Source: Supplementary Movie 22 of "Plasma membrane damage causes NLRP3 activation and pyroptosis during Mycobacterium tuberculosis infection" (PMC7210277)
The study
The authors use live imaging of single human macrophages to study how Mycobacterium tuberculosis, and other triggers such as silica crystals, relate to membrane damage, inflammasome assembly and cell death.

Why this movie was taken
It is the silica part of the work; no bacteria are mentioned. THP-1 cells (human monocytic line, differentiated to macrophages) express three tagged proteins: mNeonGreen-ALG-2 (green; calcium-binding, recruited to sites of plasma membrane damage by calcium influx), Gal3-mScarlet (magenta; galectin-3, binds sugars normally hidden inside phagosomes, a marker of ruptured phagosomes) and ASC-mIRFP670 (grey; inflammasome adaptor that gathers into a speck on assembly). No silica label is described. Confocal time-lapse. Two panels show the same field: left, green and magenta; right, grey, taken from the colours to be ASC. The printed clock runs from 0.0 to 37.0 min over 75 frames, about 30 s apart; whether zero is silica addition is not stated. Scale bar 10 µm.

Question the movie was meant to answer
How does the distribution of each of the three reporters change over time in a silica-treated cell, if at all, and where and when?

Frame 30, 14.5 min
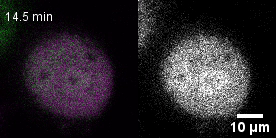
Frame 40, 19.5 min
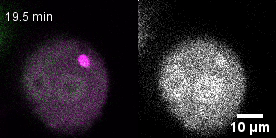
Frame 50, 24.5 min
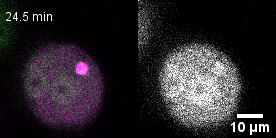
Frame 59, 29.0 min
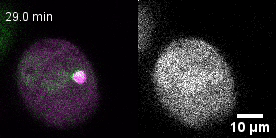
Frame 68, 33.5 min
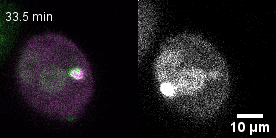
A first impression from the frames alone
Both ALG-2 waves at the phagosome coincide with episodes of cell reshaping. Seen: ALG-2 first jumps at 20.0 min, as the bulge opposite the phagosome starts to retract (19.5-22 min). The second rise (26.0-27.0 min) coincides with cell elongation, displacement of the phagosome along the margin relative to the nuclear zones, and a new galectin-3 patch at the edge. The notes describe these separately. Inference: cortical contraction may pull the weakened phagosome open again, so calcium leaks in pulses well after the first tear. The reverse is also possible: a calcium rise could drive contraction and recruit ALG-2 together. Two coincidences in one cell are only suggestive.

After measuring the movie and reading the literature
Damage marker rises in two real steps
In one macrophage that has eaten silica, a calcium-dependent damage marker gathers at the broken compartment in two steps; the cell shrinks after the first step rather than before it, but a link between marker and cell shape did not hold up for the second step or in other cells.

The tests that would settle this, calcium, volume and myosin inhibition in silica-fed cells, cannot be run here, and the timing tests that could be run came out mostly against a link between ALG-2 waves and cell reshaping.

What is solid is the ALG-2 behaviour. After the silica phagosome ruptures (galectin-3 at frame 34), ALG-2 arrives there at frame 41 and doubles at frames 53-54. ALG-2 also shifts cell-wide, from lower cytosol toward the nuclear region, while galectin-3 barely changes. These are steps, not pulses.

The shape changes are also real. Cell cross-section peaks at frames 40-41 and 54, and falls 13.4% and 12.0% afterwards. In the first wave ALG-2 is up while area is still at its maximum, and shrinkage follows; that fall is distinct from other times in the movie (p 0.02-0.03). So contraction did not precede the first ALG-2 step, which counts against the first reader's main inference. In the second wave elongation and phagosome movement come first, but the following area fall is not distinct (p 0.10-0.66), and from frame 59 all channels dim, so focus or protein loss may contribute. Frame by frame there is no correlation. A pooled test gave p of about 0.02, but it was post hoc and leans on wave 1.

Elsewhere the pattern is not clear. Movie 21, a second silica cell, dips after its ALG-2 event, but the dip depends on threshold and is not distinct. In Mtb movies, one Movie 20 event is ambiguous and the other goes the wrong way; Movies 14, 17 and 19 show no shrinkage step. In total 1 of 8 ALG-2 onsets is clear, 2 are suggestive, 1 is ambiguous and 4 are against.

I therefore favour successive damage in a restless cell, with the shape match mostly coincidence (45%), over breach followed by shrinkage (30%). Calcium is inferred from the authors' Mtb data.

Fig. 8b shows this cell but marks only the later ALG-2 stage; I found no shape analysis in the passages and supplements searched. Nearest in print is candidalysin-treated epithelium, with calcium transients, cortical actin loss, blebs and ALG-2 repair. What is left is a small single-cell example: a second ALG-2 step at one silica phagosome, and shrinkage after the first.

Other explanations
1. Breach, calcium and ALG-2 first, then shrinkage by contraction or volume loss: for, wave 1 order, Movie 21 weakly; against, wave 2 and Movie 21 not distinct, no shrinkage in Movies 14, 17 and 19. Needs calcium, volume and myosin tests, which cannot be run here. About 30%.
2. Expansion or bulging opens the breach: for, area rises before both waves (+10.2%, +6.4%) and slowly in Movie 21; against, wave 1 expansion was nearly over before ALG-2 rose, and area rose to a maximum at frame 18 with no event, though before rupture. About 12%.
3. Contraction pulls the phagosome open (the first reader's main idea): for, elongation and phagosome movement precede wave 2; against, in wave 1 ALG-2 precedes retraction. About 8%.
4. Focus change creates both: possible from frame 59 (three-channel drop); weak at the onsets, since Gal-3 spot intensity and edge width are steady there. About 5%.

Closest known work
PMC7210277 (source; passages, Figs. 6 and 8 opened): same cell and ALG-2 event, calcium with ALG-2; no shape analysis. PMC8755444 (passages opened) is the nearest: candidalysin gives repeated calcium transients, loss of cortical actin, blebs timed with them, and ALG-2/ALIX/ESCRT repair; differs in epithelial cells, a toxin and plasma membrane blebs. Left as new after it: only a second ALG-2 step at one silica phagosome, and shrinkage after the first step, in one cell. PMC6223217 (review, passages opened): wounds trigger Rho/actomyosin responses. PMC10581180 (passages opened): actin forces and ESCRT at Candida phagosomes; no ALG-2 timing against outline. PMC11939036 (passages opened): calcium leak and ALG-2 at Mtb phagosomes; no shape. PMC6282207 (abstract only): ESCRT response to Mtb and silica damage.

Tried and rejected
First segmentation included clock text; redone. Pooled area-peak test looked positive but was chosen after seeing the trace; tested singly, only wave 1 holds. Movie 21 dip looked like a repeat, but it depends on threshold and is not distinct from other times; withdrawn as a clear repeat. Movie 17 fixed-threshold retraction was not reproduced with adaptive edges, while cytosolic green fell from about 92 to 70. Movie 20 whole-mask area includes neighbours. First Movie 21 TIRF maxima hit the label. One script failed on a print error and was rerun.

